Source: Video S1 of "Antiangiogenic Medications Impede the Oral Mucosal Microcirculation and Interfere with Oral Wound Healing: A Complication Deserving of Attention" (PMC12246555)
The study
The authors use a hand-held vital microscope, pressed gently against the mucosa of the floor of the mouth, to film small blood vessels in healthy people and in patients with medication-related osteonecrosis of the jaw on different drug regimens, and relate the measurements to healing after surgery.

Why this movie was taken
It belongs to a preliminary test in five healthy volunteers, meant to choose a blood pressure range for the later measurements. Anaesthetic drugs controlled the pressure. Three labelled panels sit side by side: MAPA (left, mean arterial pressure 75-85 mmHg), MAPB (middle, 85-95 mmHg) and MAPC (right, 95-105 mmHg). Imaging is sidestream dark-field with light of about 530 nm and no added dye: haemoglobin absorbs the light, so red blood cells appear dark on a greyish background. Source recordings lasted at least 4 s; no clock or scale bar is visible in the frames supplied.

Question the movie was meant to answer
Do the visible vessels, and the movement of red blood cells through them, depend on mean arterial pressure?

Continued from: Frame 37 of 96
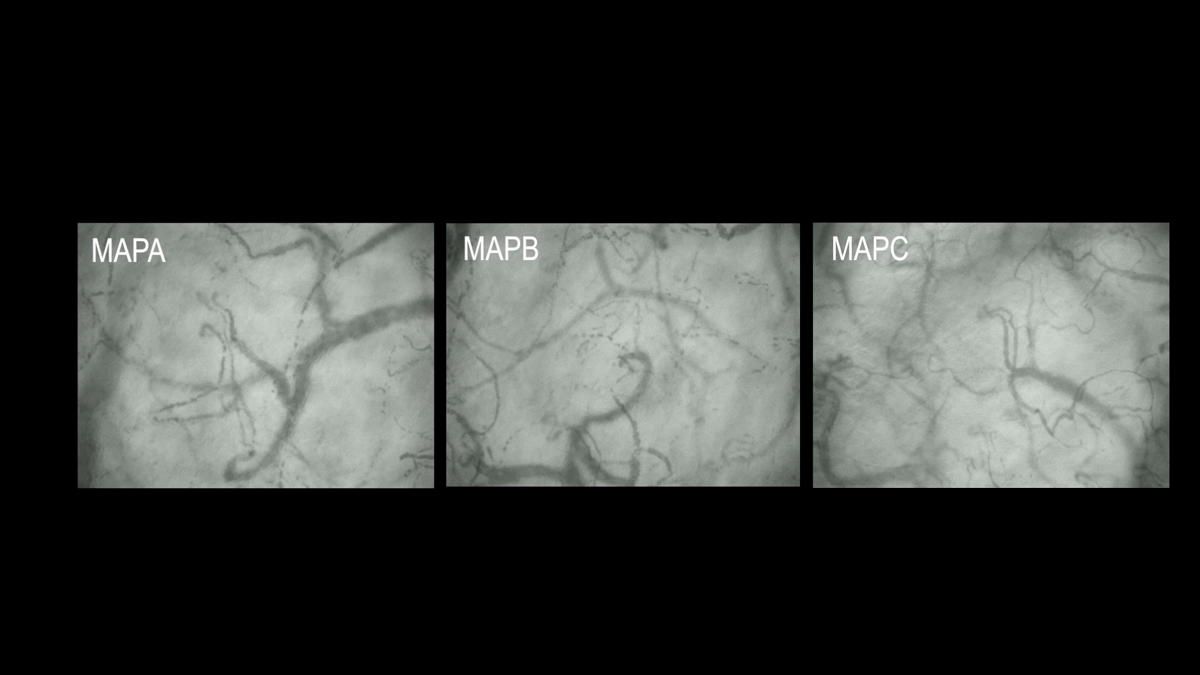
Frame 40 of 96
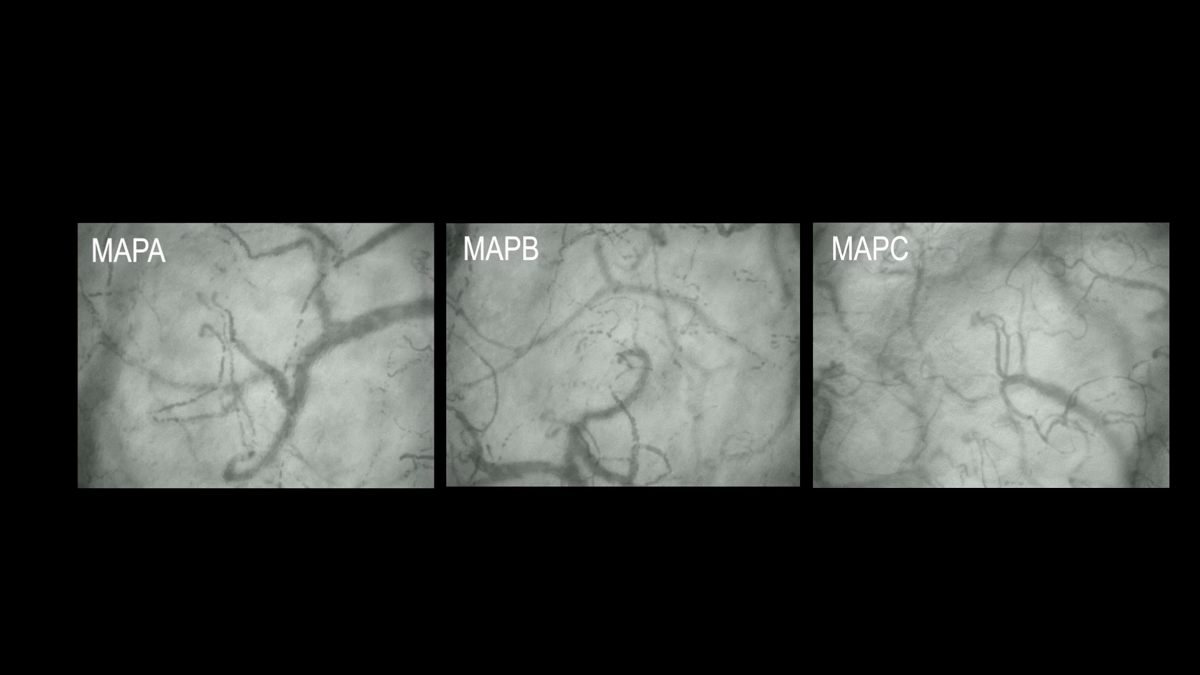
Blood in MAPC's arching capillary travels as a dense train of red cells with occasional breaks. The arch is an unbroken line at first, then a short clear gap opens near its crest, and by the current frame cells fill that stretch again. The capillary stays sharp on both sides of the gap, so lost focus is a poor explanation here. A plasma gap, or an unseen white cell, probably passed through. Because it shows for only one frame, its direction and speed cannot be read.

Below the angular capillary, a finer branch fades and then returns as a more complete curve with a hooked end. Sparse cells may be refilling it, but its blurring as the network slides makes refocusing equally plausible.

MAPA's beaded capillary stays stalled beside a venule whose blood creeps forward, and MAPB's slender arched capillary is speeding up after its pause. Trunk width holds in both, so arteriolar or venular calibre gives no sign of a response. MAPC's breaks again show that high pressure does not guarantee continuous filling.

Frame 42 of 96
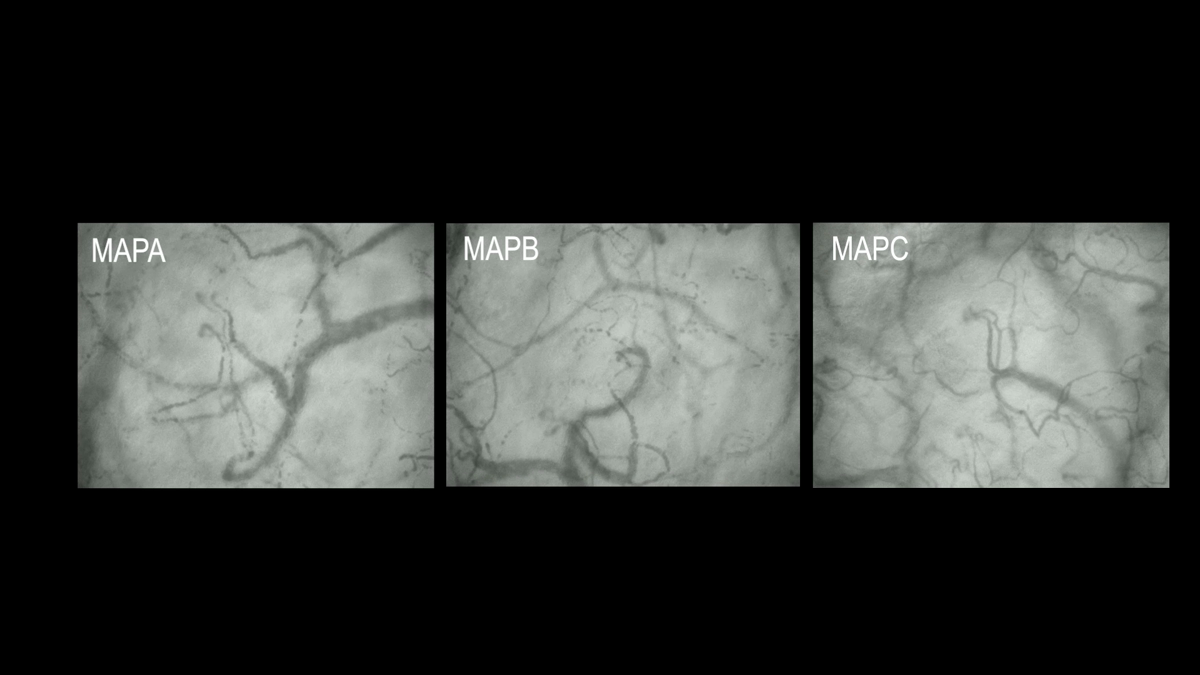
Blood in MAPC's vertical, blurred vessel appears to have two routes beyond a fork, and one of them shows how a thin capillary may connect to the deeper layer. One limb can be followed toward the upper bend of the winding capillary, and by the current frame it nearly reaches it. The other starts as a distinct line and becomes faint and diffuse. Cells could be shifting from one branch to the other, but the fading limb also loses its edges as the network slides, so a limb dipping out of focus is more likely than one emptying. Whether the vertical vessel feeds or drains the capillary is still unproven, since no moving cells are resolved at the fork.

The winding capillary and a neighbouring forked capillary keep continuous columns of red cells throughout, so superficial filling is steady here.

In MAPA, the venule's forward drift is just halting, while the beads beside it keep their places. MAPB's slender arched capillary flows forward, near its fastest so far. Trunk calibre is unchanged in both, leaving any pressure effect unresolved.

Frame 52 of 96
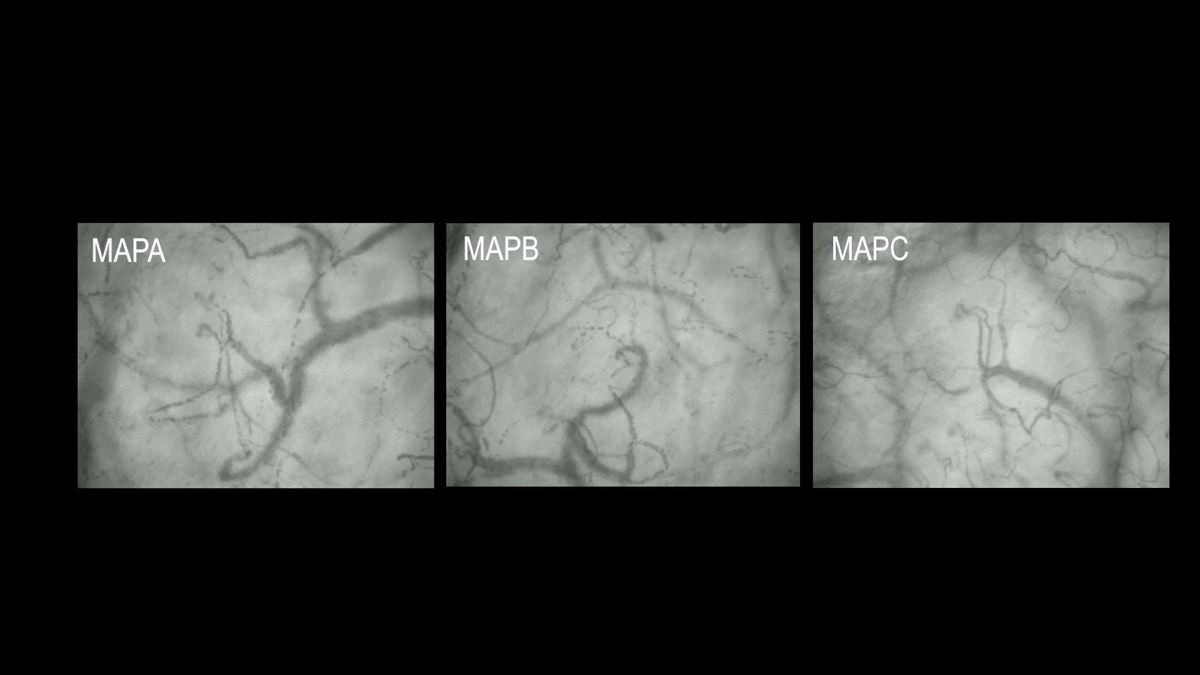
Red cells keep filling the main routes of MAPC's superficial bed, while its thinnest paths become harder to trace. The arching capillary pales toward its crest but never clearly breaks, and the fine hooked branch below the angular capillary fades over several frames until little of it remains. Sparser cells could do this, but such gradual, shared softening as the tissue slides fits a focal shift better, unlike the arch's earlier sharp gap.

Two short streaks enclosed by the arch keep their spacing and place relative to it throughout. Trains of cells flowing freely would probably have moved on, so these are more likely stretches of a capillary tilting through the focal plane, or stalled cells. The hairpin crossing the broad vessel keeps cells in both limbs.

MAPA's venular blood is pushed back again and then runs forward, the third such push at intervals of about 19 frames. If the 96 frames span about 4 s, that is near 75 per minute, which fits a heartbeat, though no clock confirms it. Beads beside the venule still hold their places, so the pulse does not carry them onward. MAPB's slender arched capillary keeps flowing.

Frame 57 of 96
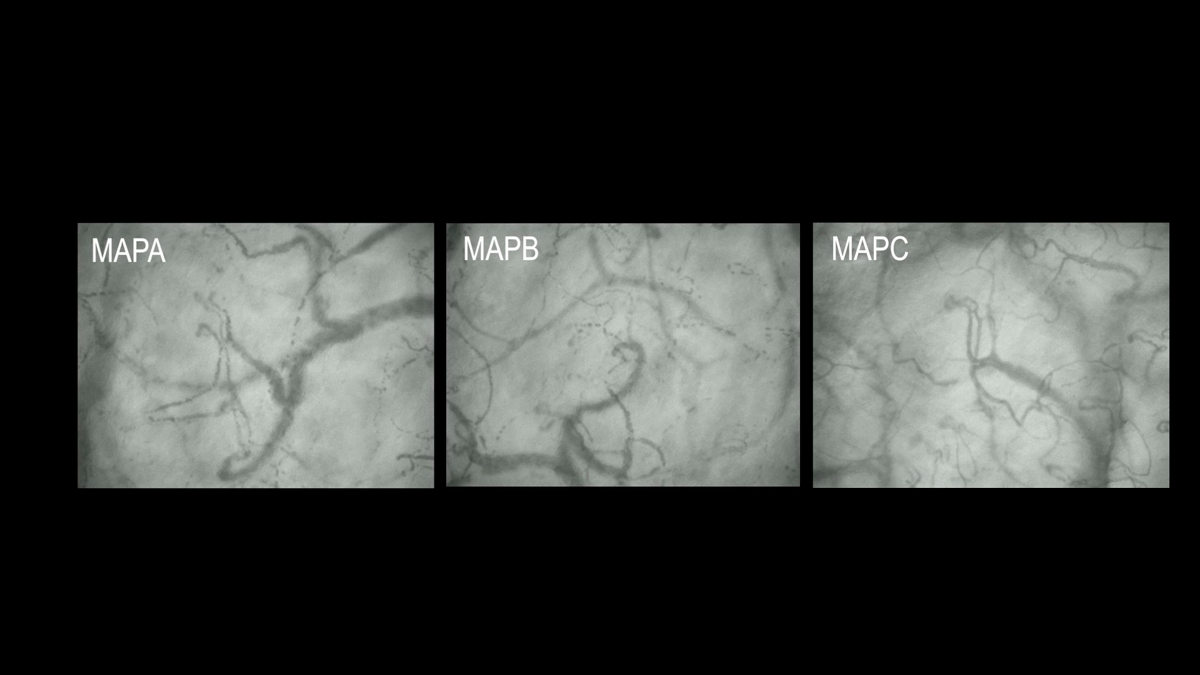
Red cells still occupy MAPC's superficial capillaries, and several paths that had faded are traceable again. The arching capillary regains an even line across its pale crest within about a frame and then stays continuous. The fine hooked branch below the angular capillary returns more gradually as a fuller curve. Sparse cells may be refilling both, but vessels that faded together and now recover together as the tissue slides fit returning focus better, supporting the earlier reading that they never emptied.

Within the arch, a narrow loop keeps red cells in both limbs while the bend joining them becomes clearer. It is probably one hairpin capillary rather than two separate ends. The two short streaks nearby still keep their spacing, which again argues against freely flowing trains of cells there.

MAPA's venule carries its patchy blood forward by about half a trunk width, while the beaded capillary beside it remains stalled. MAPB's slender arched capillary flows on. Trunk calibre holds in both, so there is no sign of altered vessel tone, and single vessels cannot separate pressure from local differences.

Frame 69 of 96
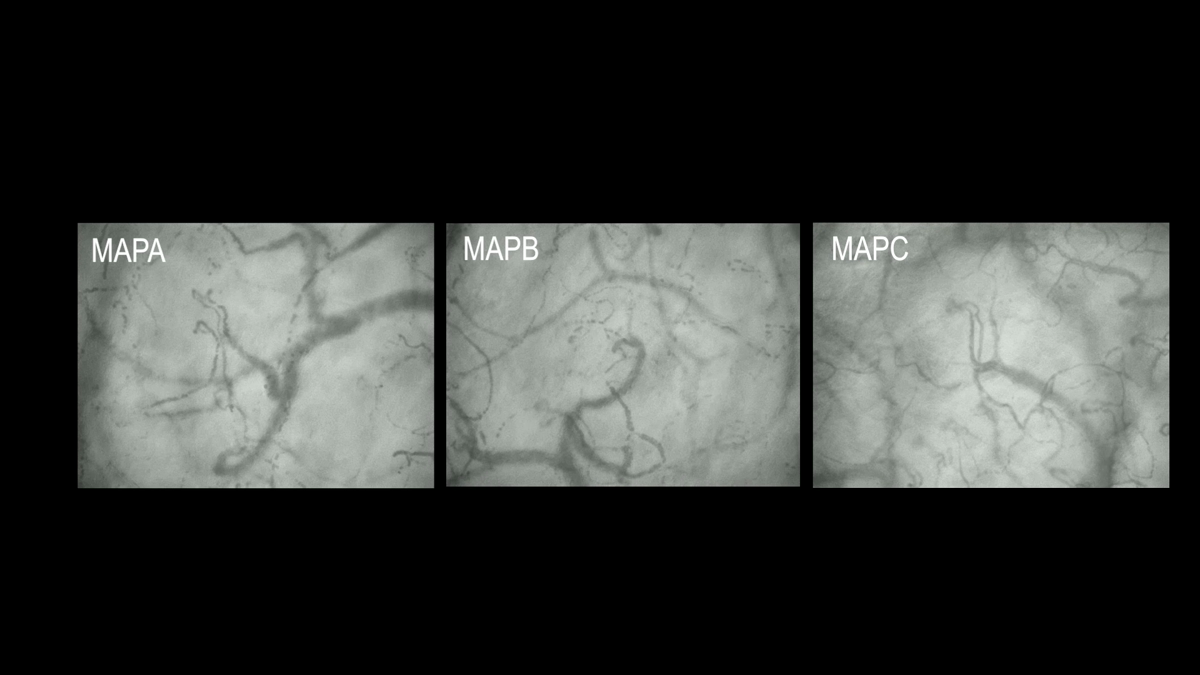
Red cells in MAPC's narrow hairpin become less evenly packed, although the arching capillary around it keeps an almost continuous column. The hairpin's fainter limb first grows clearer until both limbs and the bend form one loop, supporting the single-capillary reading. Its darker limb, smooth at first, then turns patchy, and the stretch running down beside the arch thins. A sparser train of cells has probably entered, since the neighbouring arch stays well defined, but the loop may also be tilting out of focus.

The two short streaks within the arch lengthen and nearly join into one thin path. They are therefore probably parts of a single capillary, sparsely filled or slanting through the focal plane, which weakens my stalled-cell alternative. The fine hooked branch fades again, so it remains an unreliable guide to filling.

MAPA's venular blood jerks back once more near frame 60, close to the expected beat, although the whole panel jumps there too, and then drifts forward. Its beaded neighbour stays stalled. MAPB's slender arched capillary keeps moving. Trunk width shows no consistent change.

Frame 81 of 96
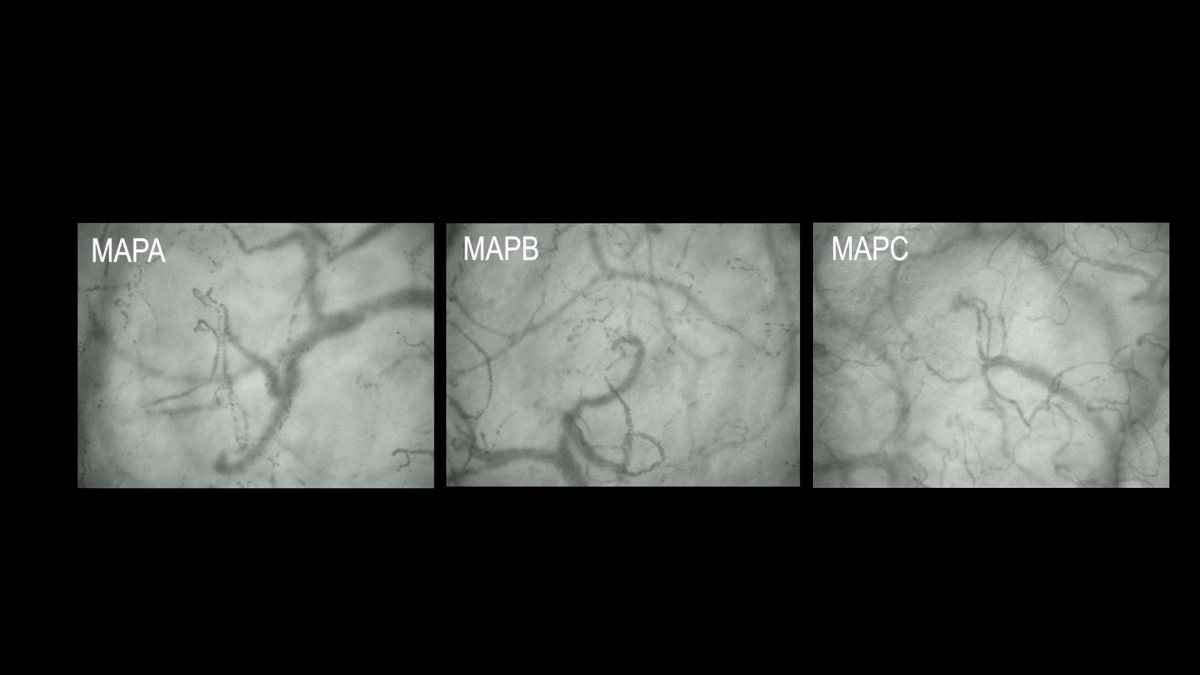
MAPC's superficial capillaries slide over a deeper vascular layer, giving the clearest evidence so far that the two lie at different depths. A broad, blurred vessel first shades the inside of the arching capillary's outer limb, then shifts beyond it, mostly in the last few frames. Floor-of-mouth mucosa is generally loosely attached, so light probe pressure could shear its layers; a change in viewing angle is also possible. The broad vessel crossed by the arch's other limb keeps its place relative to it, so it probably lies in nearly the same layer.

The arch stays continuously filled, and the narrow hairpin becomes well defined again, so its earlier patchiness was temporary. Beyond the arch's foot, a thin beaded capillary becomes a smoother line, perhaps because cells are more closely packed, though refocusing may help. The enclosed streaks remain broken, leaving their connection unproven.

In MAPA, a dense mass of cells drifts along the venule until a fifth backward push near frame 79, on the same rhythm; the stalled beads only soften as focus shifts. MAPB's slender arched capillary again slows almost to a stop, then recovers.

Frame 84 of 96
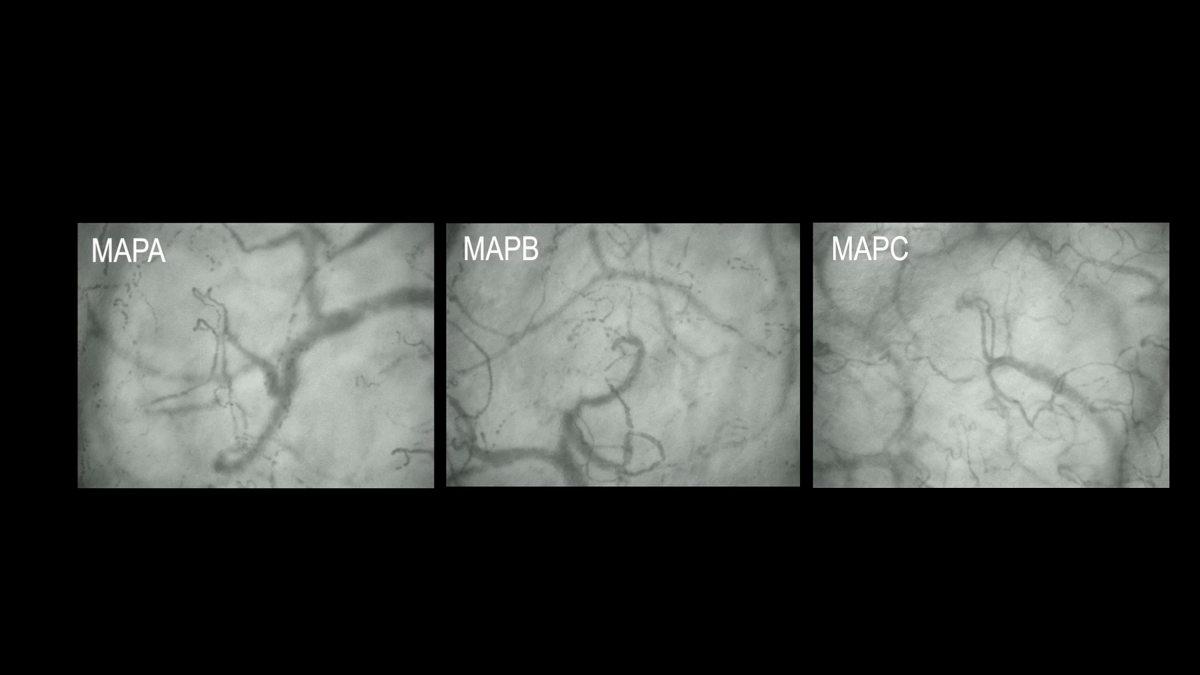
Red cells remain in MAPC's superficial capillaries, and the finest of them are easier to follow again. The hooked branch below the angular capillary regains its bend within one frame and keeps it, while a broader, softer vessel curving beside it loses definition. Thin and broader vessels changing in opposite ways suggests that focus has moved toward the surface, the reverse of the earlier exchange between layers, rather than that the branch has been recruited.

Inside the arch, the longer streak becomes almost continuous, while a shorter broken row runs parallel to it. My reading of all the streaks as one end-to-end path therefore needs revising: these may be two neighbouring capillaries or two limbs of a hairpin, partly in focus or sparsely filled. The arch and the narrow hairpin beneath it stay filled.

MAPA's venular blood nearly pauses after its backward push, and its neighbouring beads have not moved on. MAPB's slender arched capillary flows forward. Capillary visibility in MAPC can thus recover without evidence of altered perfusion, and pressure dependence remains unresolved.

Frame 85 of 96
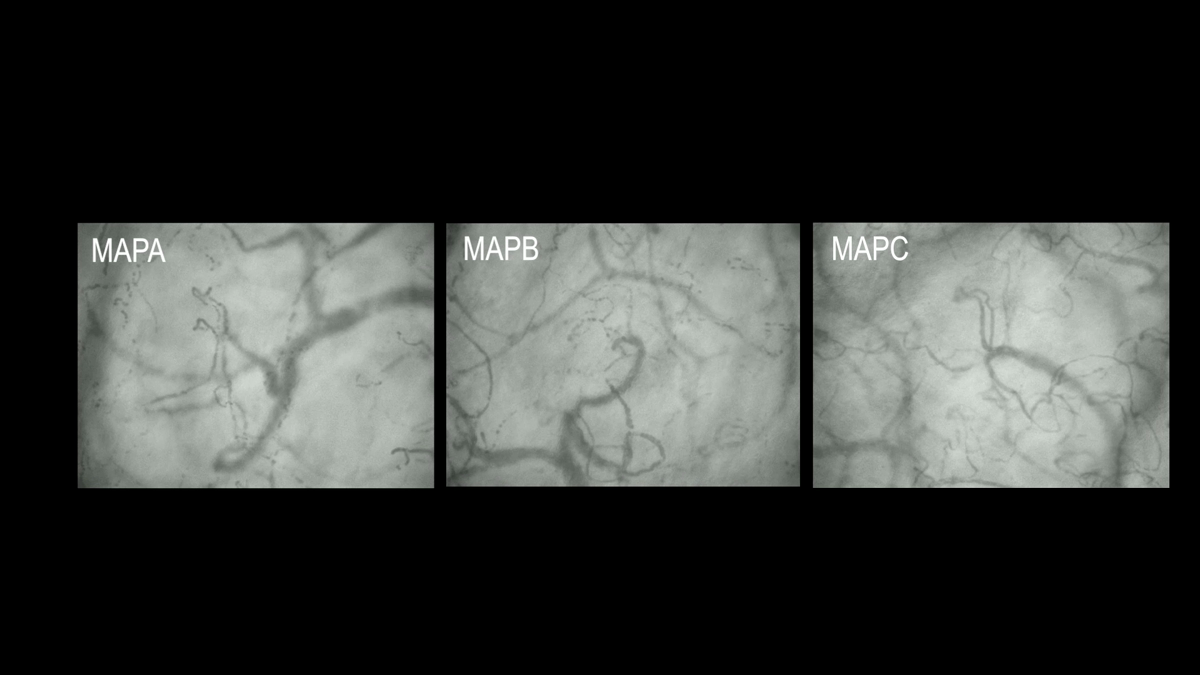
Blood in MAPC's deeper layer can now be traced through a junction, while the capillaries above it stay filled. Behind the winding capillary, two broad, diffuse vessels that were only loosely defined now converge in a clear V. The vertical, blurred vessel below also darkens, although no continuous channel between them is proven. The junction may be a venular confluence or an arteriolar branch point; without visible flow, neither can be chosen. Because the change takes a single frame as the whole network slides, a shift in focus or tilt is far likelier than sudden filling.

Beside the vertical vessel, the forked capillary's end was a dark clump and is now a smooth, curved hook. Packed cells may have spread out, but a bend turning relative to the view would look the same. The winding capillary keeps its column throughout.

MAPA's venular blood resumes its forward drift past the stalled beads, and MAPB's slender arched capillary keeps flowing. Trunk calibre is steady in both, giving no sign of a pressure-dependent response.

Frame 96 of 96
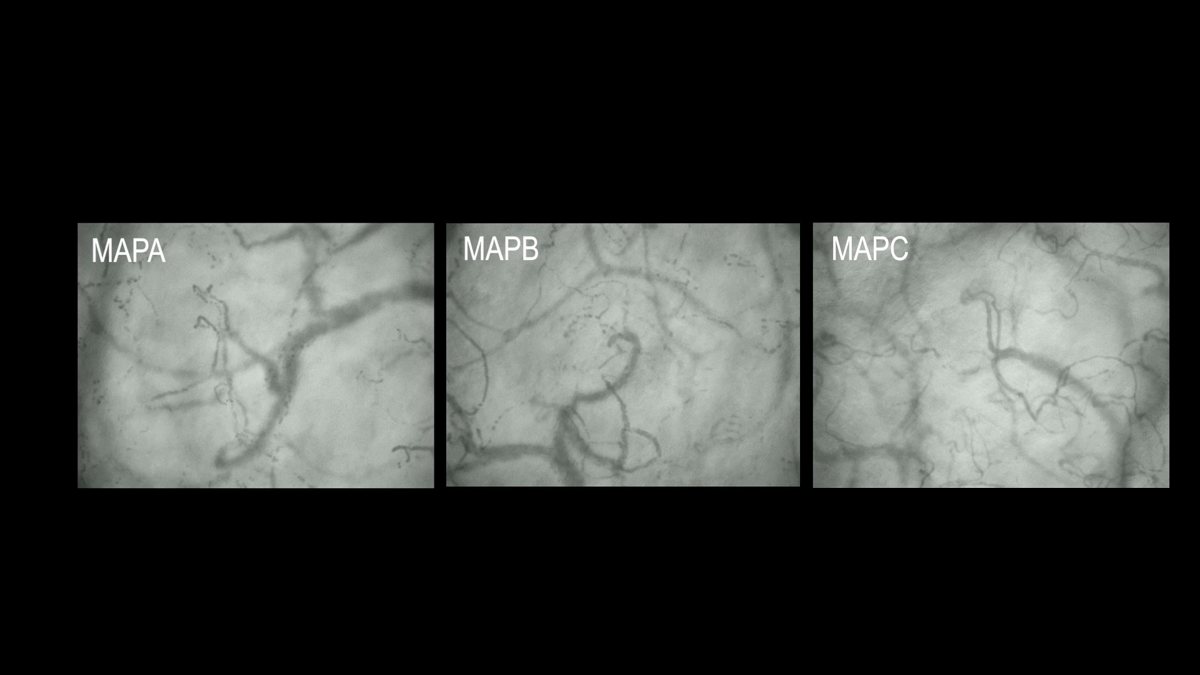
Blood in two neighbouring MAPC capillaries travels as dense trains with brief plasma gaps. A third gap crosses the angular capillary from its hooked end to its far limb over frames 89 to 91, matching the two earlier passages in direction and pace. In the arch, gaps appear at the crest, near the outer limb, and then at successive places near frames 92 and 93, the second closer to the broad vessel. That pair suggests blood running from the outer limb toward the crossing and on into the angular capillary, but separate gaps could mimic it.

The capillary beyond the arch's foot turns beaded and then smoother, which also fits fluctuating cell spacing. The hooked branch fades as the network slides, so focus may explain that. The enclosed streaks keep their two parallel rows, favouring neighbouring capillaries or hairpin limbs.

MAPA's venule carries blood forward by about one trunk width while its beaded neighbour stays stalled, and MAPB's slender arched capillary slows again. Arteriolar buffering is therefore not demonstrated: tracked flow looks slowest in MAPA and fastest in MAPC, yet each tracked vessel is a single example in a different field.

